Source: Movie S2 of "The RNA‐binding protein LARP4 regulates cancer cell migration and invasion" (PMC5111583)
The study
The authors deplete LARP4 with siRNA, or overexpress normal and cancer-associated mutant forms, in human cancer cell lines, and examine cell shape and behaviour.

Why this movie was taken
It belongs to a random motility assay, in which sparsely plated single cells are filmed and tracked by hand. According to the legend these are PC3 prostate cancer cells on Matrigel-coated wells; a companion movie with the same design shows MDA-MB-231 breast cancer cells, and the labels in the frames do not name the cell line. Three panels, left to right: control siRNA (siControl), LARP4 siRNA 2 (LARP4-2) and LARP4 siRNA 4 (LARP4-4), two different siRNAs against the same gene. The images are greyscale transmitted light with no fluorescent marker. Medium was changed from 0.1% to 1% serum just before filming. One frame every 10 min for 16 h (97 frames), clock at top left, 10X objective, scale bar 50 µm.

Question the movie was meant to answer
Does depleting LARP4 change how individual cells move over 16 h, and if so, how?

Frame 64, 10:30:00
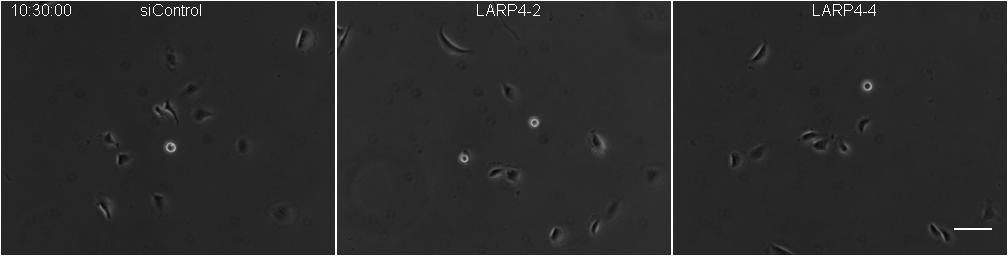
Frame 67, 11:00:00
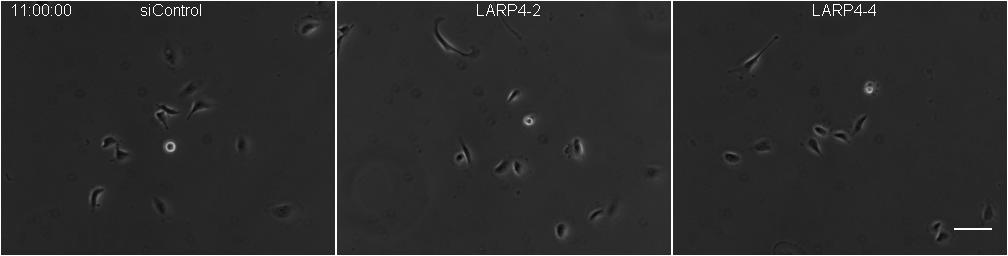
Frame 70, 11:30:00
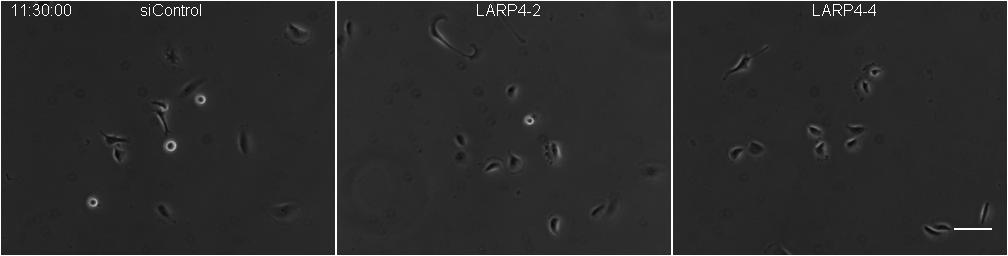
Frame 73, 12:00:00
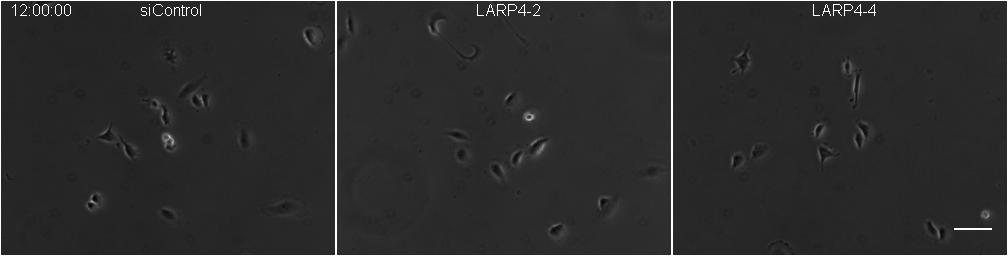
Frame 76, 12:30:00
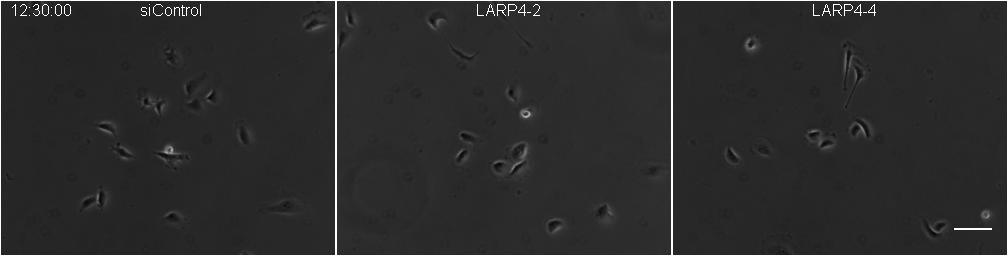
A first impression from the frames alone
A spread cell tears in two without rounding, yet neither piece runs away. A crescent-shaped cell becomes two lobes joined by a thread, which is gone by 12:50. No rounding is seen while the cell is in view, so this is not ordinary mitosis. The smaller piece stays attached and almost exactly in place for over 3 h, and the larger piece also gains little ground. Two strong opposing fronts should leave pieces that migrate apart once freed, so the traction explanation is incomplete. An anucleate fragment, a binucleate cell splitting, or a very late break of a bridge from a division outside the field all fit.

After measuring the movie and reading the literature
Two-fronted cell sheds a piece that stays put
One cancer cell stretched between two opposing fronts until only a thin thread joined them and then came apart; in this single case the smaller piece's front was already pulling back while the thread could still be seen, which may be why it stayed where it was.

What cannot be tested comes first: there is no DNA or midbody marker, only one splitting cell, and no systematic count. Whether the small piece has a nucleus, and whether LARP4 matters, stay open.

The event itself is real. A crescent-shaped LARP4-2 cell turns its two horns into separate curled fronts, its middle thins to a thread, and two bodies remain. The thread exceeds matched empty background at frames 74-77 and is last detectable near frame 78, 12:50. Compression in 8x8 blocks flattens very faint detail, so the true break could be later.

It does not look like mitosis. The cell contracts briefly at frames 56-58, lopsidedly and with peak brightness 137 against 209 in a dividing neighbour. At frames 57-60 it is one compact body, which argues against a late bridge from an earlier division, although part of its history is hidden by the image edge and caption.

Why do the pieces not run apart? In this one cell, the lower front was failing while the thread could still be seen: its dark area falls from 69 px at frame 73 to 30 at 77, and its outer limit pulls back. The thread was itself fading then, so the order is suggestive, and cause is inferred. The lower piece next shortens toward the thread side while its other tip stays held; that tip lets go between frames 84 and 85 and the piece shortens from 25 to 15 µm. A thread too faint to see or a matrix adhesion could have held it. The upper piece covers 21 µm in 200 min, at the upper quartile for its panel in a rough tracking, so it is not stalled.

The likeliest account is an interphase cell torn by two competing fronts, leaving a frontless remnant. One thick body is visible before the split and goes to the upper lobe, so the remnant is probably anucleate. Against this, the remnant is within the range of small whole cells, its contrast share later rises to about a third, and some intact cells are just as static.

Of five stretched cells looked at, one split; the other four, including the one control, did not. Movie S1 is too crowded for a fair count.

The paper does not mention it and excluded dividing cells from tracking. The nearest known case is dendritic cells ruptured by competing protrusions, whose pieces keep moving; related tearing is known with BepC and in Dictyostelium. What is left is a modest single example in which one piece stalls.

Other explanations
1. Late abscission of a bridge from an earlier division, about 12%. For: a thread with a body at each end; part of the history is off-frame. Against: one body and no mitotic rounding while visible; a single compact body about 23-28 px long at frames 56-60; the thread forms by thinning of a thick crescent over about 80 min. Needed test, midbody stain: cannot be run.

2. Binucleate or polyploid cell splitting into two nucleated cells, about 20% (overlaps with tearing). For: remnant within small-cell range, later contrast share about 34%. Against: only one thick body seen before the split. Needed test, DNA stain: cannot be run.

3. Thread fades or is removed by compression and the pieces stay joined to the end, about 10%. For: 8x8 block flattening, isolated signal at frame 83, apparent pull and release up to frame 85. Against: after frame 85 the upper piece moves off and the remnant shows no pull toward it. A delay of the real break to about 13:50-14:00 is quite possible.

4. Two overlapping cells separating, about 3%. Against: single compact body at 57-60; the neighbour at upper right is separately visible then.

5. LARP4 loss makes cells fail to stay in one piece: untested. 1 of 4 stretched LARP4-depleted cells looked at split, 0 of 1 control; these numbers cannot show a difference.

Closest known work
Nearest: PMC7265309 (opened), Kopf et al. 2020. Dendritic cells whose competing protrusions are not retracted rupture into motile pieces (nocodazole), and over 25% of Lfc-/- cells fragment into migratory cytoplasts. Same: competing fronts tear an interphase cell. Different: leukocytes in channels, and the pieces keep moving. Left as new: one PC3 cell on flat Matrigel in which one piece stalls, its front retreating before the thread is lost to view.

PMC7842913 (opened): BepC in HeLa and other cells causes failed rear retraction and fragmentation, with small portions left behind the moving body. Different: bacterial effector, stress fibres, sometimes segmented nuclei.

PMC2645504 (opened): model, with review, of crawling-driven, cell-cycle-independent fission in Dictyostelium. Same class of mechanism; different organism.

PMC11394378 (opening only): amitotic division of polyploid cancer cells; relevant only if the remnant has a nucleus.

From memory, not tested: human interphase cytofission after failed cytokinesis; the search for it did not return such a paper.

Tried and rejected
- First tracking runs: the first crashed, the second printed nothing; redone in checks.
- First thread profile used a fixed line that the upper body moved off; replaced by a ridge search with empty-background controls, then block activity.
- Abnormally small remnant as proof of no nucleus: rejected, it is small but not an outlier.
- Immobility as proof of no nucleus: rejected, some intact cells are as static.
- Integrated contrast as mass: rejected, the upper body falls from about 7800 to 4000 with no loss visible and the remnant's share rises from 12-17% to about 34%.
- Automatic tracks are few (16-22 windows per panel) and can swap near contacts, so panel speeds are a rough yardstick.
- Not done: front measured in a window moving with the piece; systematic count of splitting events.

